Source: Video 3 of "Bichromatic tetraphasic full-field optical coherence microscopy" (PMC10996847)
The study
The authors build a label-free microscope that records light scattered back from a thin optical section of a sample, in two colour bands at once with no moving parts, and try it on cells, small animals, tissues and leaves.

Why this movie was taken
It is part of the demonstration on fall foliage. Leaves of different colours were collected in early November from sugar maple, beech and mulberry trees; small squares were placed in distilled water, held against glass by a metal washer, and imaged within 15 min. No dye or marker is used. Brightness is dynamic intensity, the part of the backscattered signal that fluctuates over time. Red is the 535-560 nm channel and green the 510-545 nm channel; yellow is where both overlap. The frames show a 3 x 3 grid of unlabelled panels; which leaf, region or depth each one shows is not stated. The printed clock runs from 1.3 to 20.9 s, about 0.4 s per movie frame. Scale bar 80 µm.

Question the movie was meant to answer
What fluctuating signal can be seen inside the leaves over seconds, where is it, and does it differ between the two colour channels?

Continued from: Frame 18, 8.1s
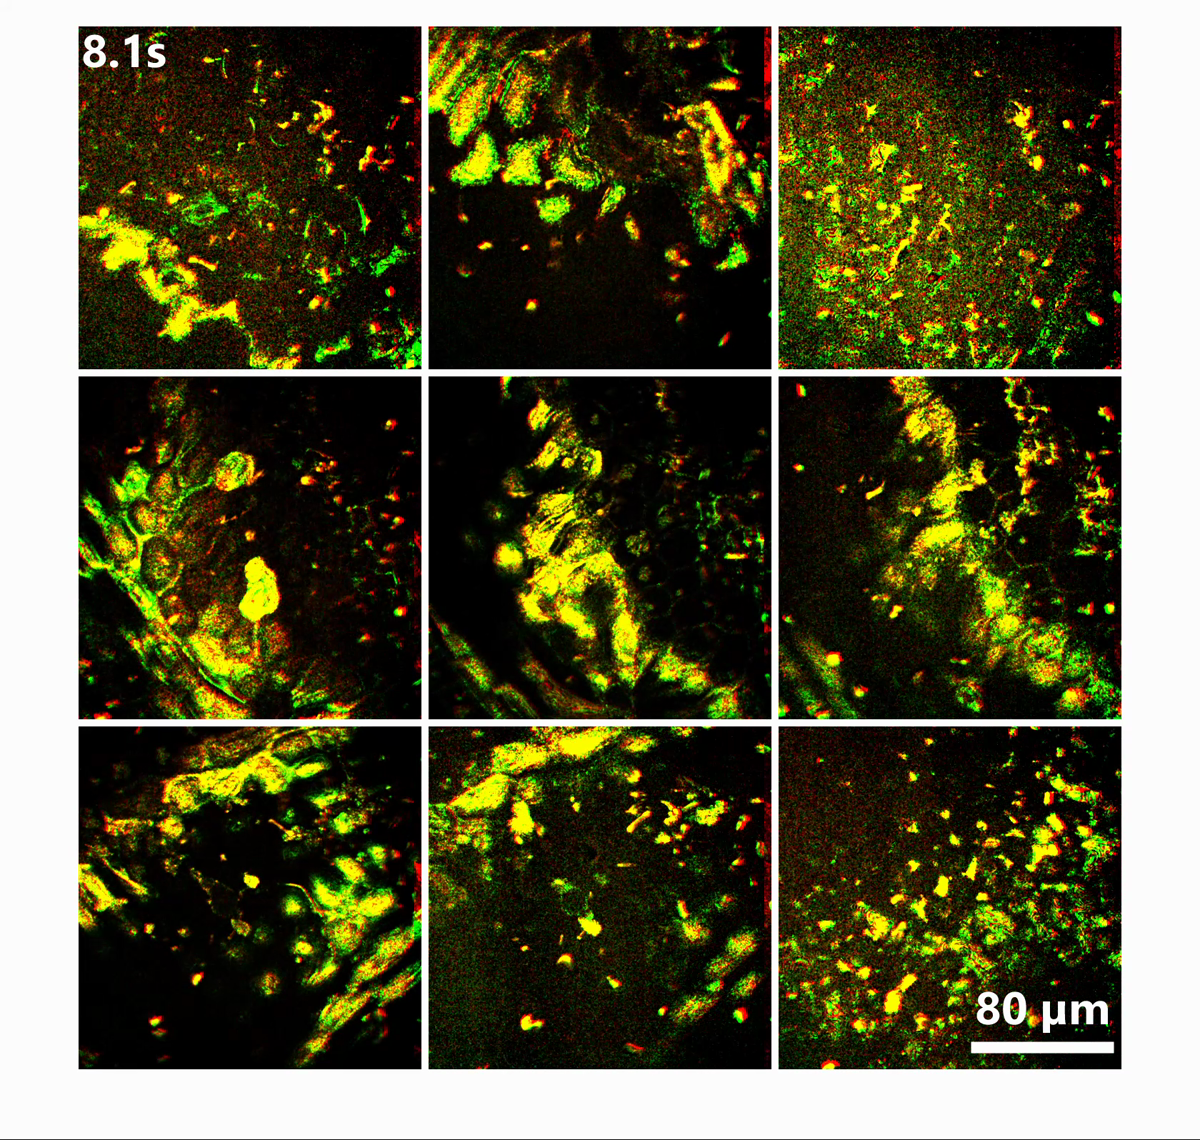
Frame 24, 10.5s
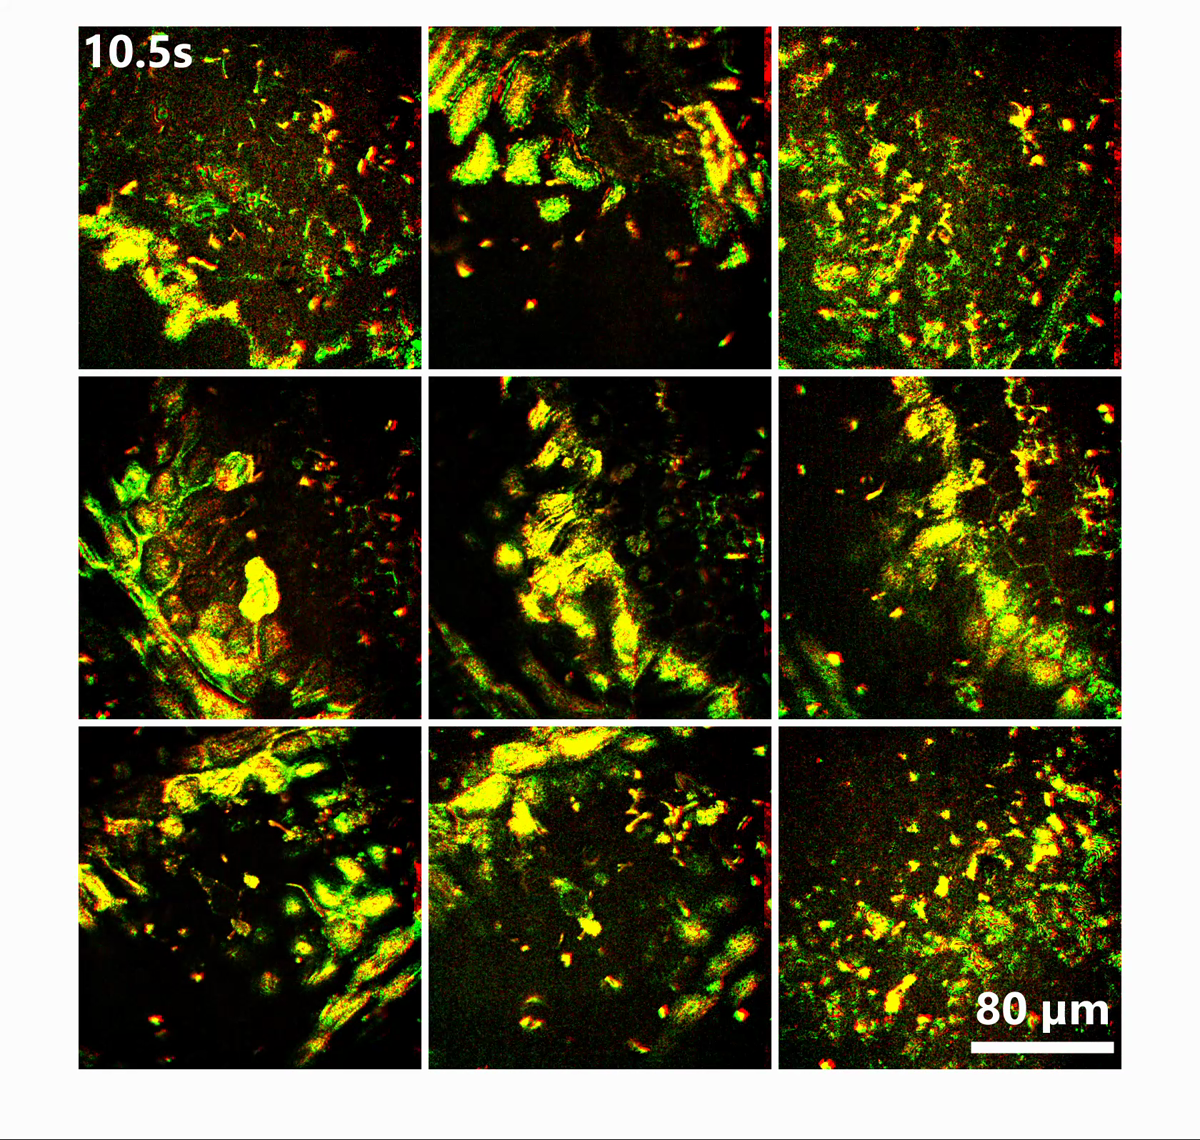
Inclusions continue to turn or drift within fixed compartments. In the bottom row's middle region, the lowest compact inclusion splits from 9.7 s into bright parts with a curved piece beside them, while the bright body and the dotted ring next to it hold still. Rotation or movement through focus would explain such a local change better than rupture. In the neighbouring region, a small inclusion becomes a curved hook by 10.5 s without travelling, so it may have tilted or a scatterer beside it begun moving.

In the middle row's last region, polygonal cell edges stand out again as ringed grain clears at 9.7 s and are still visible at 10.5 s. The edges keep their own brightness while the grain comes and goes around them, so masking, not a stop in movement, explains their poor visibility.

The third region's branched patches also survive its passing grain, and the straight band about 60 µm long near its edge persists, stronger at 510-545 nm, except when the grain covers it at 10.1 s. It is perhaps a vein-associated cell file, but streaming along it cannot be followed.

In the second region, the second grainy body below the cells has almost gone, while the cell row above has lost only about a fifth of its bright area. Focus drift or fading internal motion could both give this slow, ordered loss.

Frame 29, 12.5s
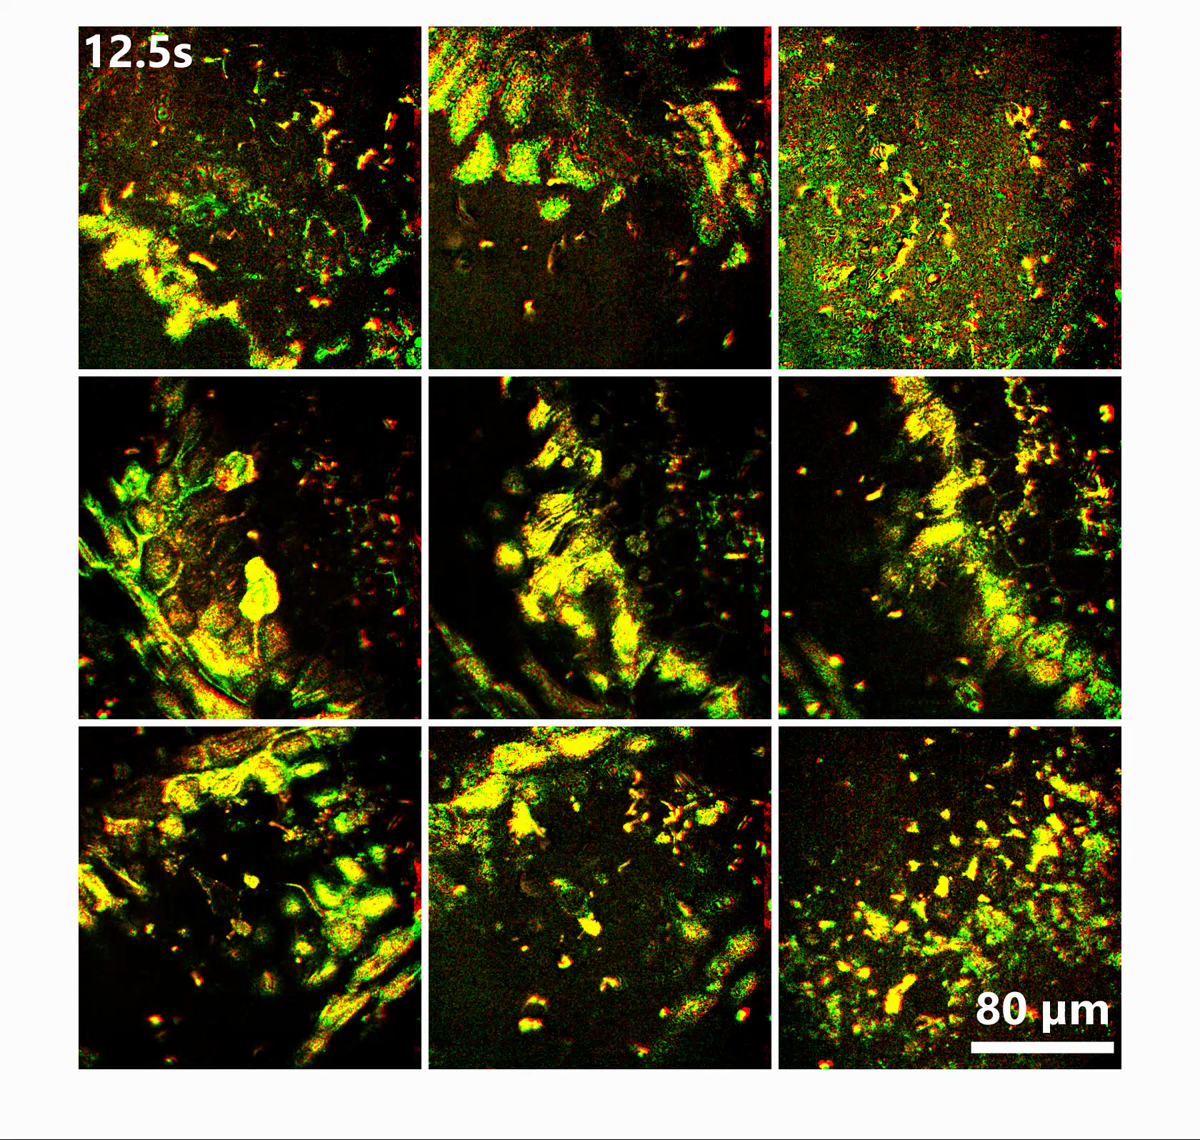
Cells in the middle row's last region still have fluctuating edges around quiet interiors. Ringed grain covers the tissue at 11.7 to 12.1 s, and when it clears at 12.5 s the thin polygonal outlines are fully visible in the same places. The edges kept much the same contrast above their surroundings throughout, so the grain hid them and neither stopped nor restarted them. Recurrence at fixed boundaries fits a thin mobile cytoplasmic rim around a large vacuole. Walls that only recoiled after a jolt should flare and then decay, which these edges do not do, although steady small vibration of a strongly reflecting wall remains possible.

In the bottom row's middle region, the lowest inclusion has resolved into two adjoining bodies by 11.7 s, and a curved arc flares beside the dotted ring at 11.3 to 11.7 s and is faint again by 12.5 s. Rotation or drift through focus is again likelier than division.

The third region's branched patches and straight band fade under dense grain at 12.5 s, probably another masking episode. In the second region, a curved strand below the cells is clearer, but grain rises there too, so I would not call it newly active. A third grainy body there, stable until about 11.7 s, has lost nearly half its bright area, and the first region's patch has dimmed by over a third and lost its compact outline.

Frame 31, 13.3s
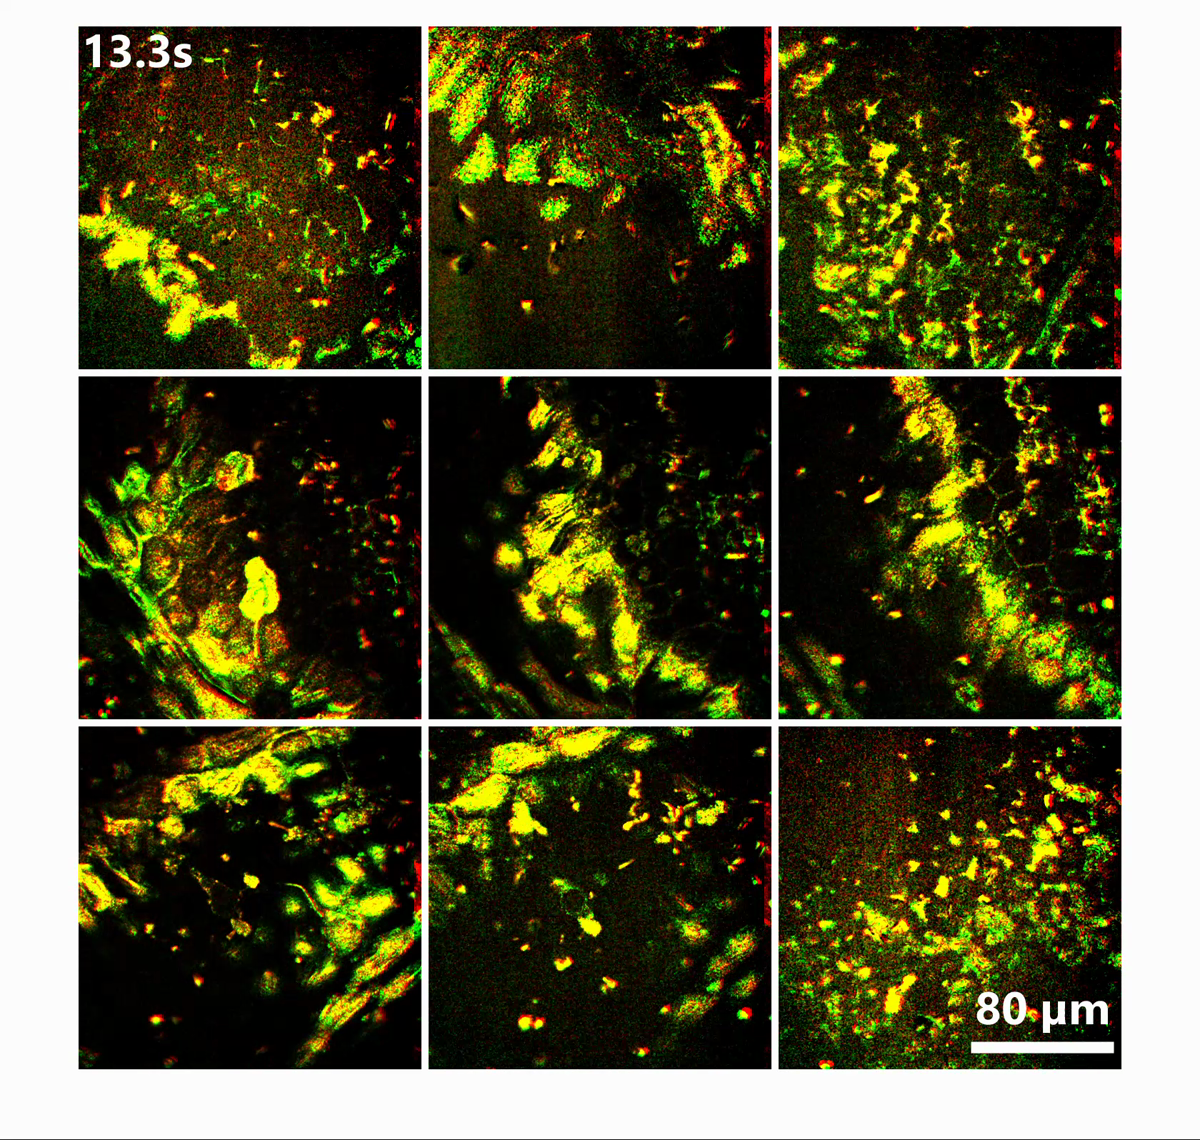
Cells in the third region again show motion held in fixed places. As the dense grain thins at 12.9 s and largely clears by 13.3 s, the branched patches return where they were, joined by broader grainy patches beside them. This supports masking by a passing disturbance, although some of the added signal may be tissue still settling. The straight band at the edge also reappears, stronger in the 510-545 nm channel, with a faint extension beyond its brighter 60 µm. A vein-associated cell file would fit, but no flow can be followed.

In the middle row's last region, the thin polygonal cell edges persist for another 0.8 s without widespread grain and without decaying. That makes wall recoil less likely and a mobile cytoplasmic rim somewhat likelier, though steady vibration of the walls remains possible.

The second region's curved strand shortens and changes outline but stays near its place, which gives no sign of streaming. The grainy bodies below its cells continue to shrink and do not come back as the grain varies, and gaps between the cells widen. That slow, one-way loss differs from the reversible masking elsewhere and suggests the tissue is slipping out of the optical section, though fading motion inside dying cells would look alike.

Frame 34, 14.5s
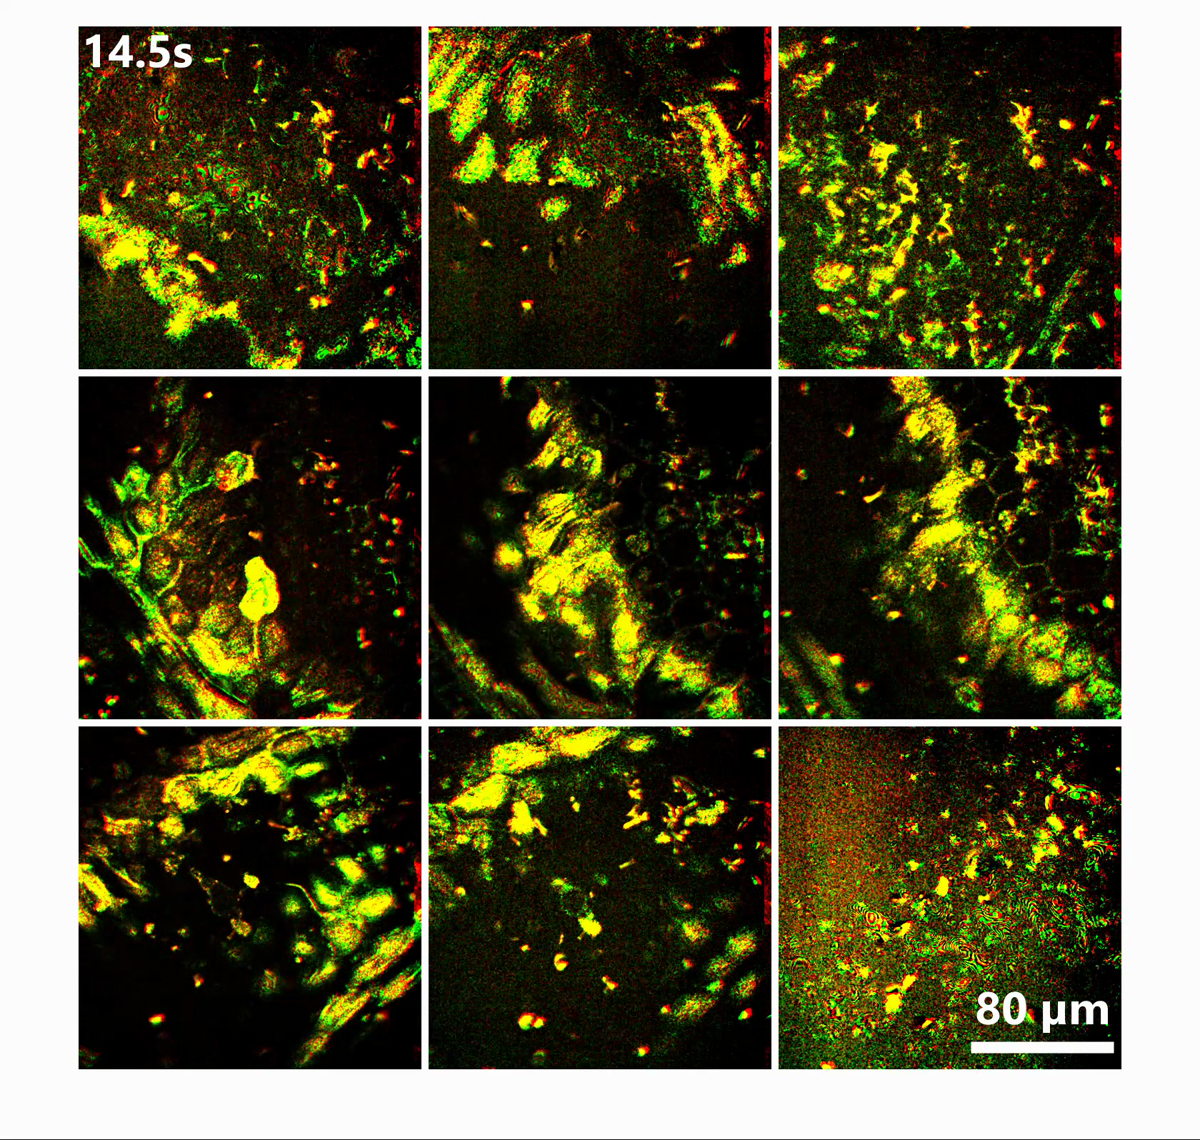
Cells beside the bright tissue in the middle row still show fluctuating edges around quiet interiors, and similar but fainter polygons, visible since the start, are a little clearer in that row's middle region. Several of those fainter cells hold a rounded, grainy body about 10 µm across, perhaps a nucleus, a plastid cluster or a crystal. The same pattern in two recordings suggests a shared cell layout, with thin cytoplasm around large vacuoles. In the last region the edges dim by about a fifth under weak ringed grain at 13.7 s and are strong again by 14.5 s. They lose contrast during the disturbance and do not gain it, so a jolt is not what makes them bright; a mobile rim or constant slight wall motion fits better.

In the bottom row's last region, ringed grain comes, eases at 14.1 s and returns by 14.5 s. Diffuse patches break into rings while compact inclusions persist in place. Repeated displacement of that piece would explain this better than cells switching activity on and off, and some of the diffuse signal may itself be sample motion.

In the third region, the branched patches again outlast passing grain and the straight band remains as strong as before. It holds its place without any traceable flow.

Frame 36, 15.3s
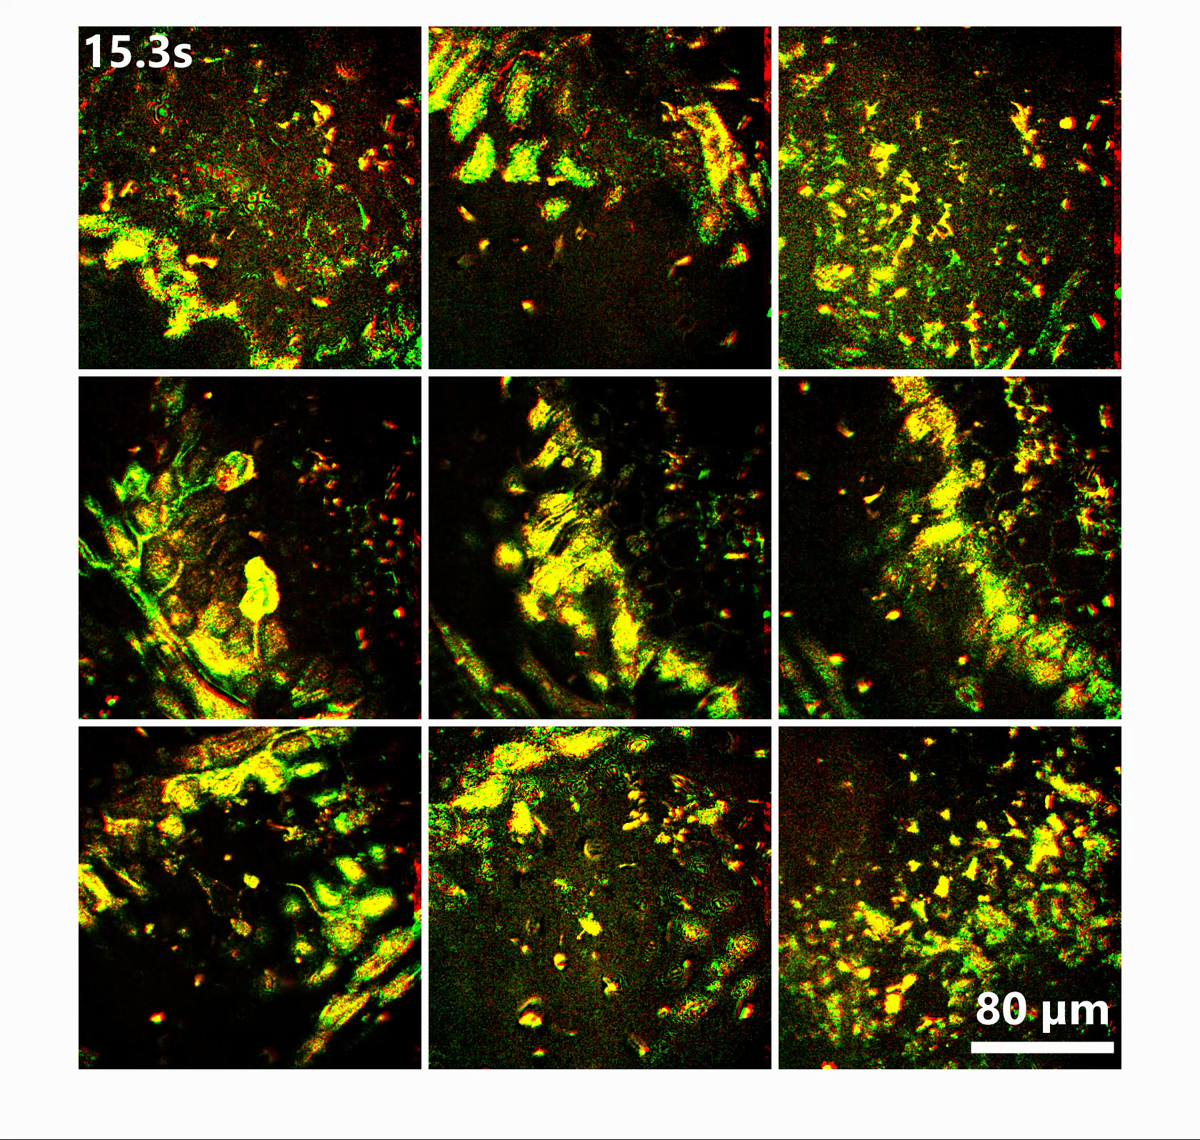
Cells in the bottom row's last region regain their localised motion as a disturbance passes. The ringed grain mostly clears by 14.9 s, and by 15.3 s compact inclusions stand out in their former places among grainy, partly ring-shaped patches, some roughly cell-sized. The patches that had broken into rings are grainy again, which supports masking and somewhat weakens my suggestion that this diffuse signal is sample motion. Surviving cytoplasm or Brownian agitation could produce it, and residual settling may still add to it.

In the neighbouring region the opposite happens at 15.3 s: elongated cells along one side break into rings and the dotted ring beside the bright body is broken up, while that body stays put. A curved inclusion also flares above it, but it arrives with the disturbance and may only have been displaced.

In the middle row's last region, the polygonal edges lose about a tenth of their contrast between 14.9 and 15.3 s but stay in place and nearly unbroken around most of each cell. So small a change needs no pause in rim motion and no recoil of the walls.

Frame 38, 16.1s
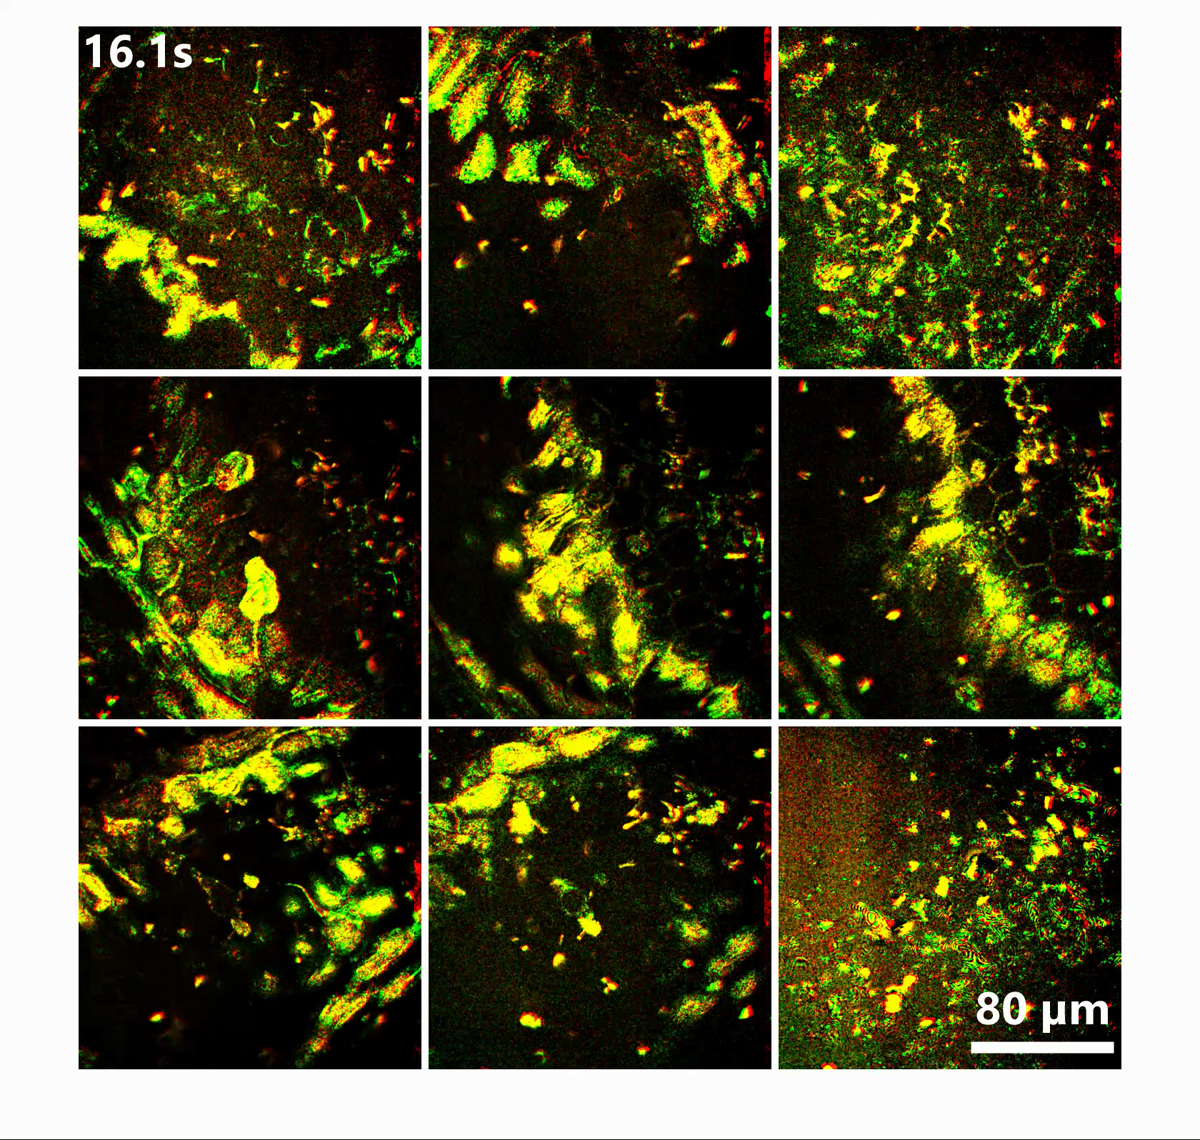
Cells beside the bright tissue in the middle row's last region keep fluctuating at their edges: the thin polygonal outlines are continuous at 16.1 s around interiors that stay quiet, only slightly stronger than at 15.3 s. No widespread ringed grain precedes this. Edge signal that holds steady between disturbances fits a thin mobile cytoplasmic rim, or walls that reflect strongly and vibrate a little all the time; no particle can be followed along them.

In the bottom row's middle region, ringed grain clears and the elongated cells along one side become grainy again, which supports masking. The dotted ring beside the bright body is whole again, the curved inclusion above it fades to a faint trace, and the lowest two-part inclusion looks compact, so these changes were reversible, as rotation or focus drift would predict. A small body beside the bright cells starts to brighten from about 15.7 s.

The neighbouring last region is disturbed again by 16.1 s: its diffuse patches break into rings while many compact inclusions keep their places, so their contents probably did not suddenly become inactive.

